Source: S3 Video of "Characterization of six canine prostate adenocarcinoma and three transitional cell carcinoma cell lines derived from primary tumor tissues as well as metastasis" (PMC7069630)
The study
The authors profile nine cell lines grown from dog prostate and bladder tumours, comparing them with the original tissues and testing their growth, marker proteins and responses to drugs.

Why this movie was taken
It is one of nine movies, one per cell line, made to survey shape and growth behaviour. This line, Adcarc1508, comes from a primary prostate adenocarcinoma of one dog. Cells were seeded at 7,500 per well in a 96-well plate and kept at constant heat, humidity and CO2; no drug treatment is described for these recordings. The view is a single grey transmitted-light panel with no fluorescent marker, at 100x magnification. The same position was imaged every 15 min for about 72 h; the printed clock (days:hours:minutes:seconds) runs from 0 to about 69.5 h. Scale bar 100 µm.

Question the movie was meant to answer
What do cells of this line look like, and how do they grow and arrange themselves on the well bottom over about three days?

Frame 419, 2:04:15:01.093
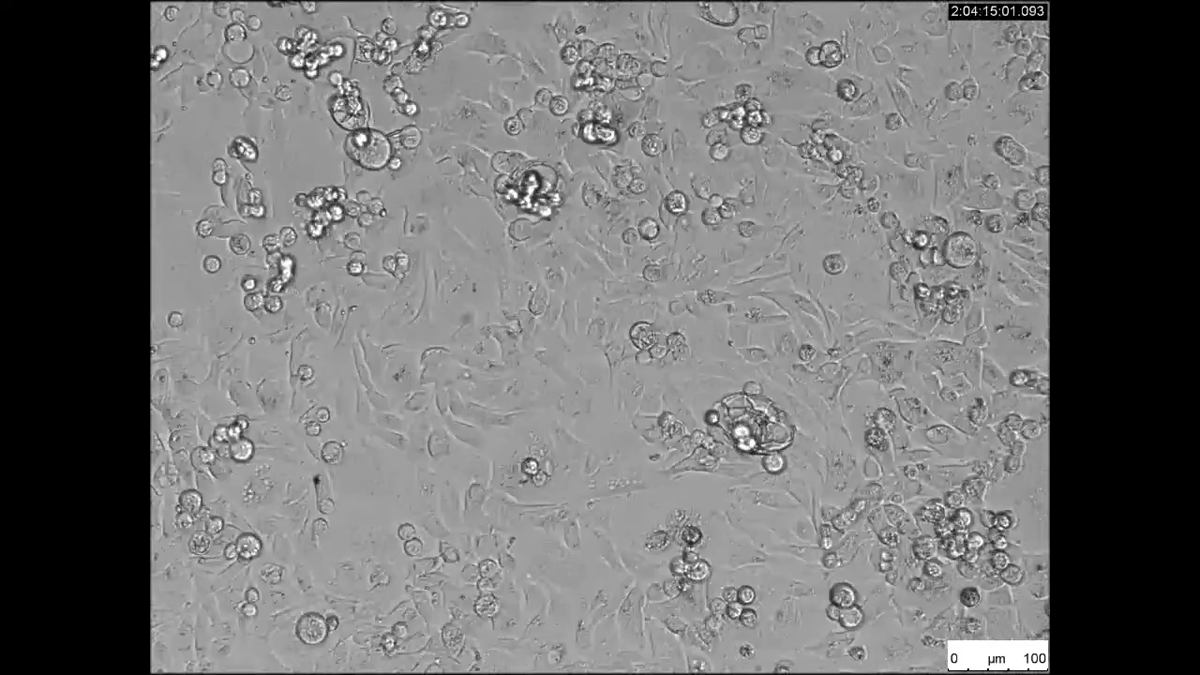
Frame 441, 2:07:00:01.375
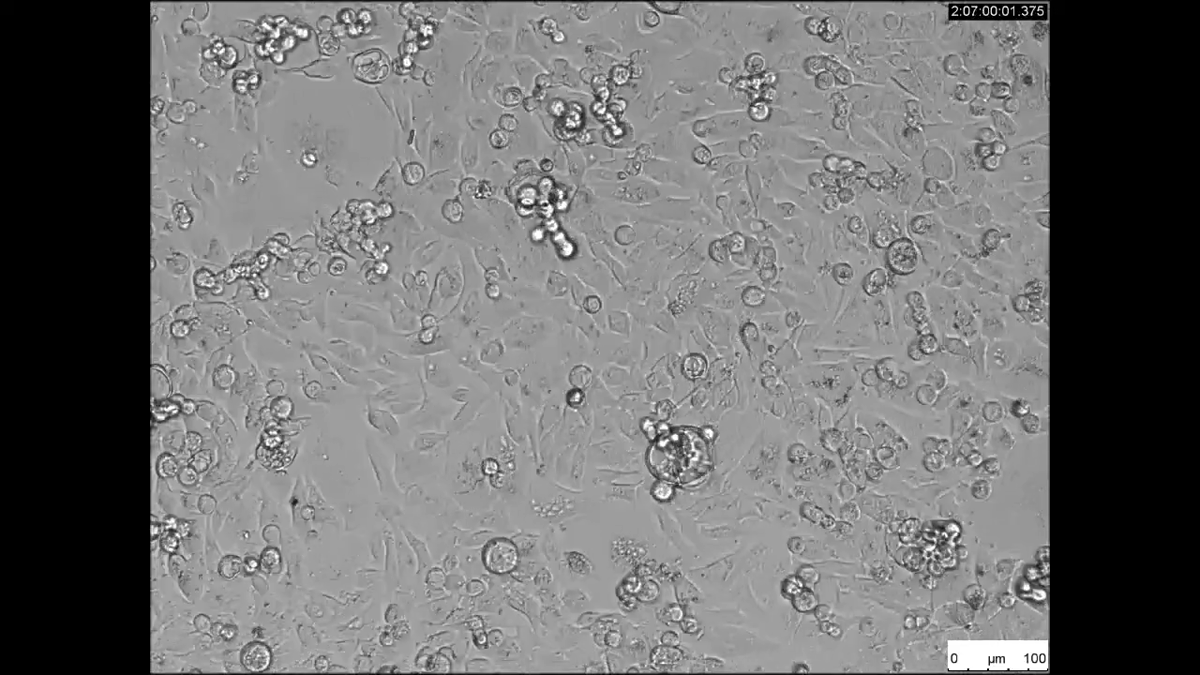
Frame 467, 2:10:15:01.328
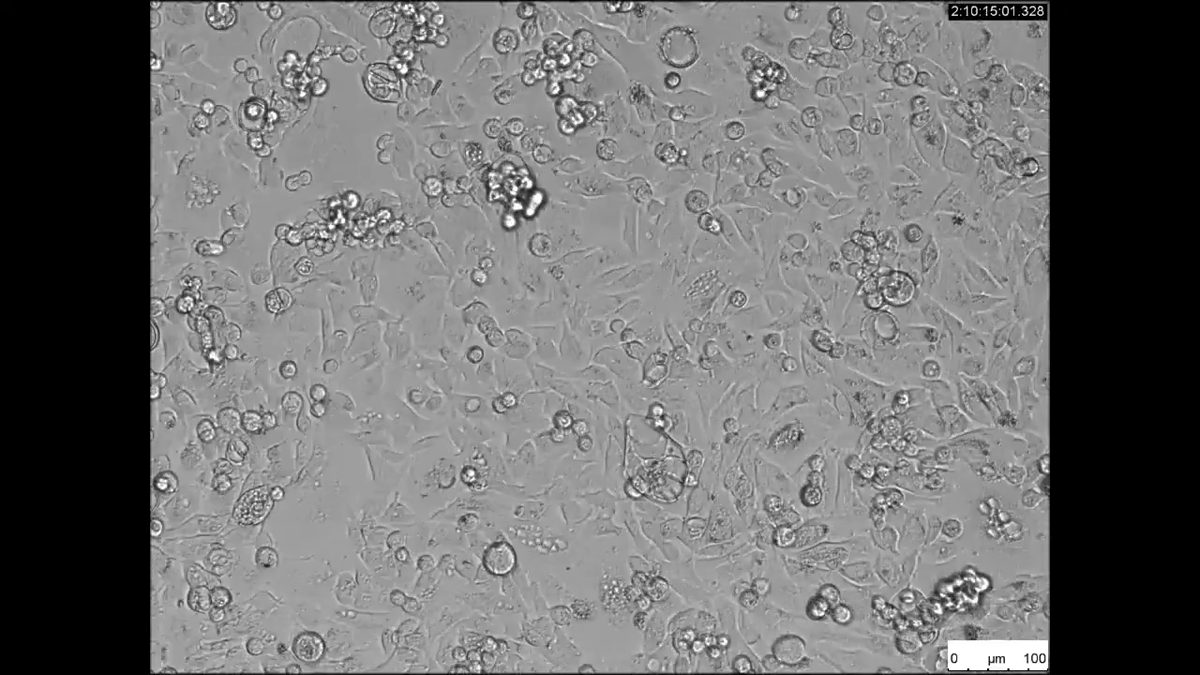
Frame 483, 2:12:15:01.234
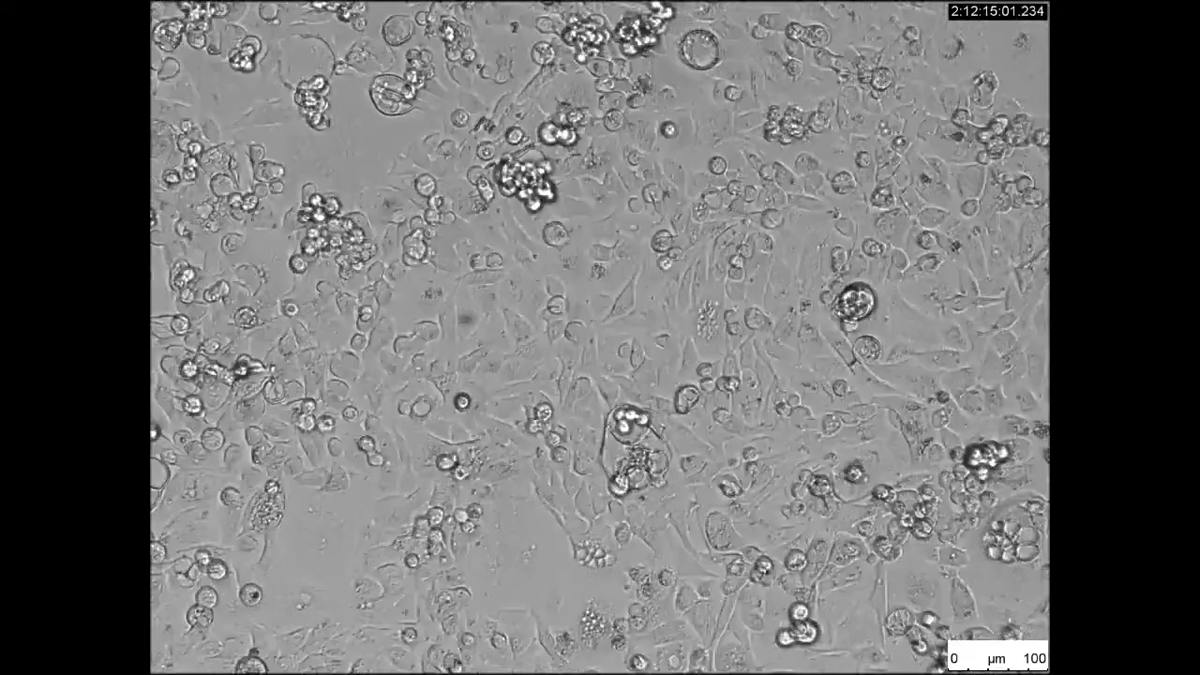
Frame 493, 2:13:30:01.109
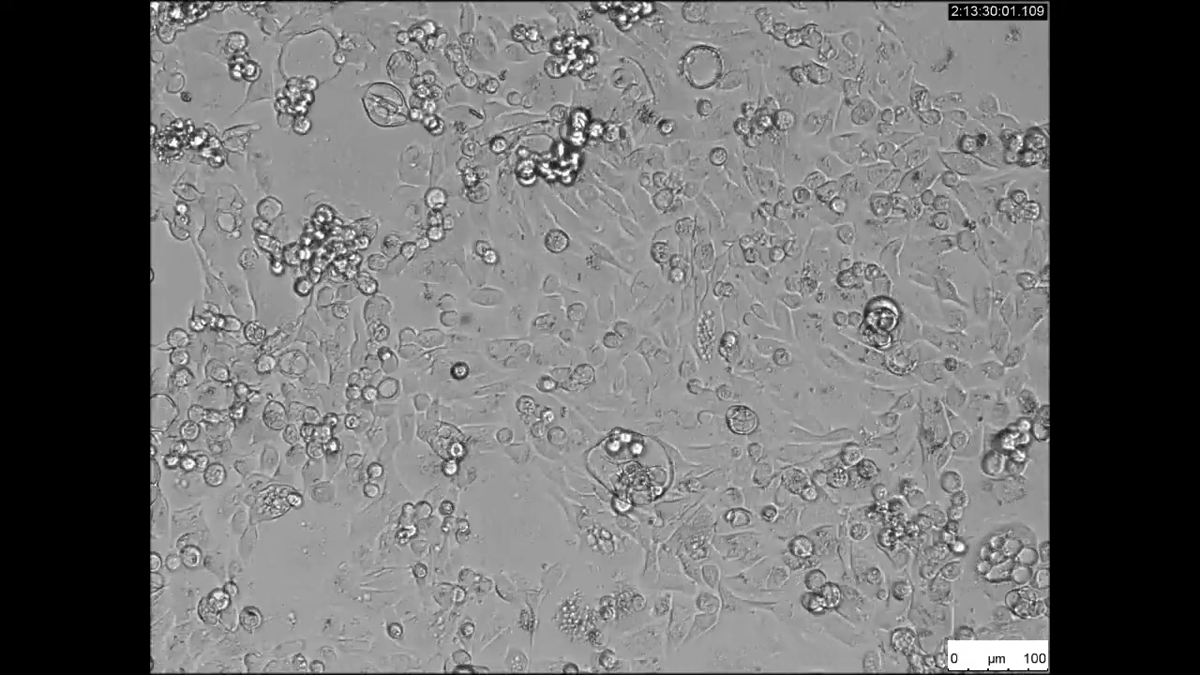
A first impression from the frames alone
A ballooned cell bursts within one imaging interval. Seen: a taut pale sphere of about 50 µm at 53:30 became a fading ring, fine granules and a small bright sphere at 53:45. It had swelled from an apparently thin flat cell between 50:30 and 51:00. Known: vacuole-driven death (methuosis) can end in membrane failure, unlike apoptotic fragmentation. Inferred: a spontaneous lytic end-point for some vacuolated cells, less than 3 h after ballooning. Neighbouring chambered cells survived, so some difference in wall strength or vacuole pressure needs explaining.

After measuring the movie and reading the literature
"Burst" giant cell probably flattened out again
A giant dog prostate cancer cell that seemed to burst most likely rounded up for almost three hours and then spread flat again as one cell; a second giant cell in the same movie clearly did the same, and two more probably did.

No dye, DNA label or faster imaging exists for this movie, so cell survival and mitosis cannot be tested directly. Within that limit, the striking event is real but probably not a burst.

At 53:30 a taut granular sphere about 50 µm wide sits at upper left; at 53:45 it is a faint ring around granules. No splice or unusual stage step explains it. The small bright sphere left behind is probably the round cell already lying on the flat cell before it rounded, although it is obscured just before the event.

With contrast raised, the ring becomes a moving front: radius 24-30 px before, 50 px at 54:00 and about 60 px at 54:15, where 1 px is about 1 µm. The smooth zone around the granules widens from the 30 px measurement floor to 81 px by frame 445. Granules stay central and radially arranged. This is what re-attachment and flattening look like; collapse of a ruptured cell would not be expected to produce it (established knowledge). Similar smooth texture covered the area before rounding, so some apparent open plastic may have been the cell itself (inference).

I examined four vanishing giant spheres. Two, including this one, clearly re-spread. The second was round from 54:30 to 58:15, a pale disc at 58:30, then a sharp-edged territory whose free radius grew from 31 to 58.5 px in an hour. Two others, at 49:00-49:15 and 49:45-50:00, became granule patches within visible outlines and are only probable. No division was seen in the four. This is not a census of giant cells.

Several measurements cut the other way. The free radius later fell to 34 px in the target and to 34.5-49 px in the second cell; the third hardly exceeded the floor and the fourth rose only late. The front is ambiguous after 54:15. The random-point control sits at the floor, and the granules fade over hours, as debris might. I therefore keep about 15% for lysis.

Rounding and re-spreading are what the images show; failed mitosis and polyploidy are inferred. The source paper mentions few large multinucleated cells and vacuoles and shows one very large nucleus, but in the passages read it does not describe this behaviour. The nearest opened paper, PMC9957731, shows endomitosis in giant ovarian cancer cells with labels; what remains new is a drug-free, unlabelled example in one canine line. A coarse search of four other movies found no equivalent but could have missed it.

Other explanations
1. Lytic burst or methuosis (the reader's reading), about 15%. For: abrupt loss of contrast, granules that later fade, no daughters seen. Against: outward-moving edge, widening smooth zone, compact radial granules for hours. The interior was mostly granular rather than one clear vacuole, though frame 421 is partly clear. Deciding test not available: an impermeant DNA dye.
2. Floated off or out of focus, under 3%. Against: granules stay at the site, neighbours stay in focus, an intermediate ring is seen.
3. A neighbouring thin cell spread into space left by a dead one, about 5%. Against: the front is concentric with the patch at 431-433 and a similar sequence occurs in case 2. Not excluded at 15 min sampling.
4. Escape of an engulfed inner cell, under 5%. Against: a small cell was already there before rounding; its identity through 423-429 is inferred.
5. Encoding, splice or stage artefact, under 1% for the event; compression does limit edge visibility.

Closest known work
Nearest opened: PMC9957731 (passages read). Giant ovarian cancer cells undergo multipolar or restitution endomitosis, i.e. mitosis without full division, with labelled spindle and chromatin. Same: giant cancer cells that can stay one cell. Differs: labels, tumour; rounding and re-spreading are not what the read passages measure. Left as new: only an unlabelled, drug-free example in one canine prostate line, with mitosis unproven.
PMC5177773 (passages read): paclitaxel-induced giant Hey cells, endoreplication and endomitosis by FUCCI. Differs: drug-induced and labelled.
PMC9960874 (opening only): mitotic slippage in doxorubicin-treated MDA-MB-231. Differs: drug-treated.
PMC6199859 (opening only): staurosporine-induced flat giant A549 cells, time-lapse. Differs: induced.
PMC3118192 and PMC6335761 (openings only): methuosis, vacuolisation then rupture, the mechanism the first reader invoked.

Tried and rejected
A circle fit locked on to neighbours and under-read the radius. Hough detection stopped at frame 281 in one run and at tolerant settings found the target in only some frames, with the 25-peak cap reached, so no census is claimed. The free-radius measure has a 30 px floor and its random control sits on it; it is weak for case 3 and declines late in cases 1 and 2. The edge ridge is unreliable after 435. I first read 393-395 and 399-401 as further bursts; stronger contrast showed outlines around the granules.

